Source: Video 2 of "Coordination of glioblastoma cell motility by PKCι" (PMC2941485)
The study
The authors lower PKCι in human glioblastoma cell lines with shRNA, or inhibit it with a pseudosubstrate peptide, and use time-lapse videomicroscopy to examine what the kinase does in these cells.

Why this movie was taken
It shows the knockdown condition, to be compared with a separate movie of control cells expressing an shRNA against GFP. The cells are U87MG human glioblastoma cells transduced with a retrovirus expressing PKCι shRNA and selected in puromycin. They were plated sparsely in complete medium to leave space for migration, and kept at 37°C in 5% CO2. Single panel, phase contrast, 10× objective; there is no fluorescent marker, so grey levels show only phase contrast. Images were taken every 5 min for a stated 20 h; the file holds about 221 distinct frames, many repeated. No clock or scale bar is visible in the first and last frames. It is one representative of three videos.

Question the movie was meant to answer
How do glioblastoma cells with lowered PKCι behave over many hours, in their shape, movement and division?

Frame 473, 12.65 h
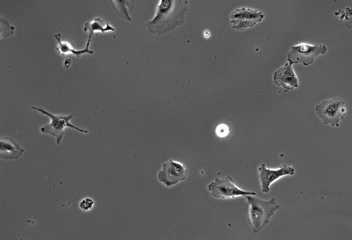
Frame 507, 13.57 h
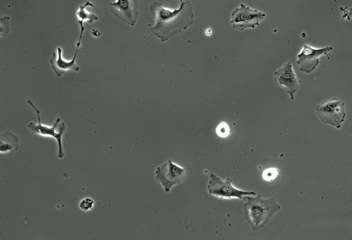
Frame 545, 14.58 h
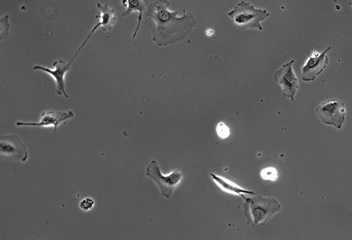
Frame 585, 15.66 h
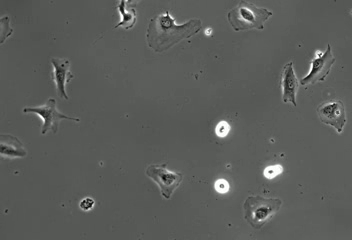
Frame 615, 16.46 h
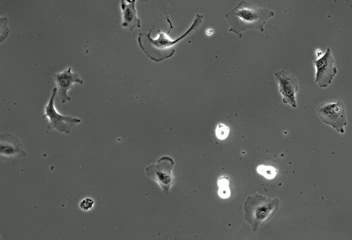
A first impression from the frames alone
Two of four cells that rounded stayed round for 7-8 h without lasting cleavage or respreading, beside a neighbour that divided. Seen: one cell rounds by about 12.1 h and the other by about 13.0 h. Both remain bright, tethered near the same spot and changing shape at 20.0 h. The fourth cell, close by, rounds by 14.8 h, cleaves by about 16.1 h and respreads. Shared medium, light or temperature therefore cannot force this outcome alone. Staying in place and moving actively for hours does not look like quick death and detachment. Inference: failed or prolonged mitotic exit, failed cytokinesis or slow death. Cell-to-cell variation in knockdown depth could separate the outcomes but is unmeasured. My earlier comparison found no equally long rounding in the control movie.

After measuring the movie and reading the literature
Two of four dividing tumour cells never finish
In one movie of tumour cells with lowered PKCι, two of the four cells that balled up as if to divide kept changing shape for about six hours without separating and spreading, while two divided normally; the source paper already reports this delay.

A dividing cell balls up, splits and flattens within a few hours. In this single movie of U87MG glioblastoma cells with lowered PKCι, four cells ball up fully. Two (D, C) split 0.9-1.5 h later and spread. Two (A, B) round as abruptly but are still bright and unspread at the end. What cannot be tested comes first: there is no chromatin or death marker, no rescue, no per-cell PKCι level and no second knockdown movie. Mitosis, cause and stage are therefore inferred.

The observation is confirmed with a correction to time. The 20 h scale gives 7.9 and 7.0 h; counting the ~221 distinct images at 5 min gives about 425 and 385 min. Both exceed the authors' control range of 150-300 min, neither reaches their 500 min, and both are cut off by the end of the file.

Measurement adds one detail. A and B are first quiet, changing shape by 0.07-0.10 per image like other cells before cleavage. From about frame 519 they lobe and pinch for some 6 h at 0.20-0.22, the level of C and D while cleaving. This holds over four thresholds and two duplicate filters, and a static dead-looking body scores 0.024. Several things weigh against reading much into it. A control pair of daughters, in a crowded patch, scores 0.21-0.28. A and B start lobing almost together although they rounded 0.86 h apart. Two dark centres at times leave open that they did cleave and stayed rounded together.

Neither other movie shows such long rounding. In the control, cells on top of neighbours stay bright for 4-5 h, one slightly beyond the paper's range, but they divide and flatten. The peptide field has divisions only; the authors found just 5 delayed events in three such movies.

The source paper reports the main finding and cites this video: most depleted cells entering mitosis stay rounded, many never finishing, with 10 delayed and 3 normal events against 0 and 35 in control. Mixed outcomes are in its table. Fig. 6B shows a cell round to 865 min whose late stills are smooth, so restlessness is not general. Fig. 2 and Additional file 1 add nothing on mitosis.

Best explanation: delayed or failed mitosis, as the authors say. Failed exit, death after arrest, and arrest with an unstable cortex all remain open; precedents for the last are fly aPKC mutants and combined microtubule and Aurora B inhibition. The result is known; what is left is a small undocumented detail in two cells.

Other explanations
1. Slow death, or death after mitotic arrest (about 0.3): for, blister-like lobes, persistent brightness, flecks near B; against, no shrinkage (area A 147 to 203, B 176 to 242), no fragmentation or loss of refractility by the end. Hours of blebbing can precede death; not excluded.
2. Arrest before anaphase with an unstable cortex (about 0.15): chromatin unseen. Precedents: PMC12750452, PMC4359025.
3. Cleavage with two daughters that stay rounded together (about 0.1): two dark centres at frames 645-653, and a control pair stays bright and lobed for hours before flattening; against, single-body outlines in most frames.
4. Non-mitotic rounding or detachment (about 0.05): against, abrupt rounding like C and D, little drift.
5. Shared light, medium or temperature as sole cause of the rounding (below 0.05): C rounds later and divides. A shared event could still time the onset of lobing, since A and B begin together.
6. Repeated frames or compression (below 0.02): result stable with both duplicate filters; static body in the peptide movie 0.024.
7. Knockdown level separating the fates: untestable; only a pool average of 60% is given.
Items 1-4 and failed exit are stage-level alternatives; 1 can follow 2.

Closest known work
PMC2941485 (source, opened) is nearest: same cells, same video, prolonged rounding reported and counted. Left as new: only the undocumented quiet-then-restless shape sequence, in 2 cells. PMC4359025 (opened, passages): in fly epithelium Cdc42 RNAi gives continuous blebbing of the mitotic cortex and aPKC-ts mutant mitotic cells show similar large bleb-like deformations; differs in organism, stage, and in that no hours-long division failure is described in the passages read. PMC12750452 (opened, passages): vinblastine plus an Aurora B inhibitor gives continuous deformation in prolonged mitosis in RPE1 cells; similar look, different cause. PMC6246935 (search abstract only): Aurora inhibitor prolongs mitosis, glioblastoma lines including U-87MG and A172. PMC8551657 (search abstract only): aPKC phosphorylates Lgl1 in glioblastoma.

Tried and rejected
Control as counterexample: long bright tracks at frames 259-421 and 461-627. By eye these are dividing cells or daughters that stay bright on top of neighbours, about 4 and 5 h on the 20 h scale, then flatten. The 5 h one slightly exceeds the paper's 300 min limit, and its pair scores 0.21-0.28 in shape change: this goes against treating lobing itself as a knockdown effect.
Peptide movie: several divisions completed or in progress, no long rounding; its pre-cleavage sphere scores 0.05. Bright bodies there that stay all movie are static and dead-looking; not counted.
Early bright phases in the main movie, frames 9-143: partly retracted cells with protrusions, not spheres; excluded.
Dead-body comparator: thresholding worked for 1 of 4 objects.
Literature searches found no other report of PKCι loss prolonging mitosis in human cells; titles and abstracts only, so not proof of absence.

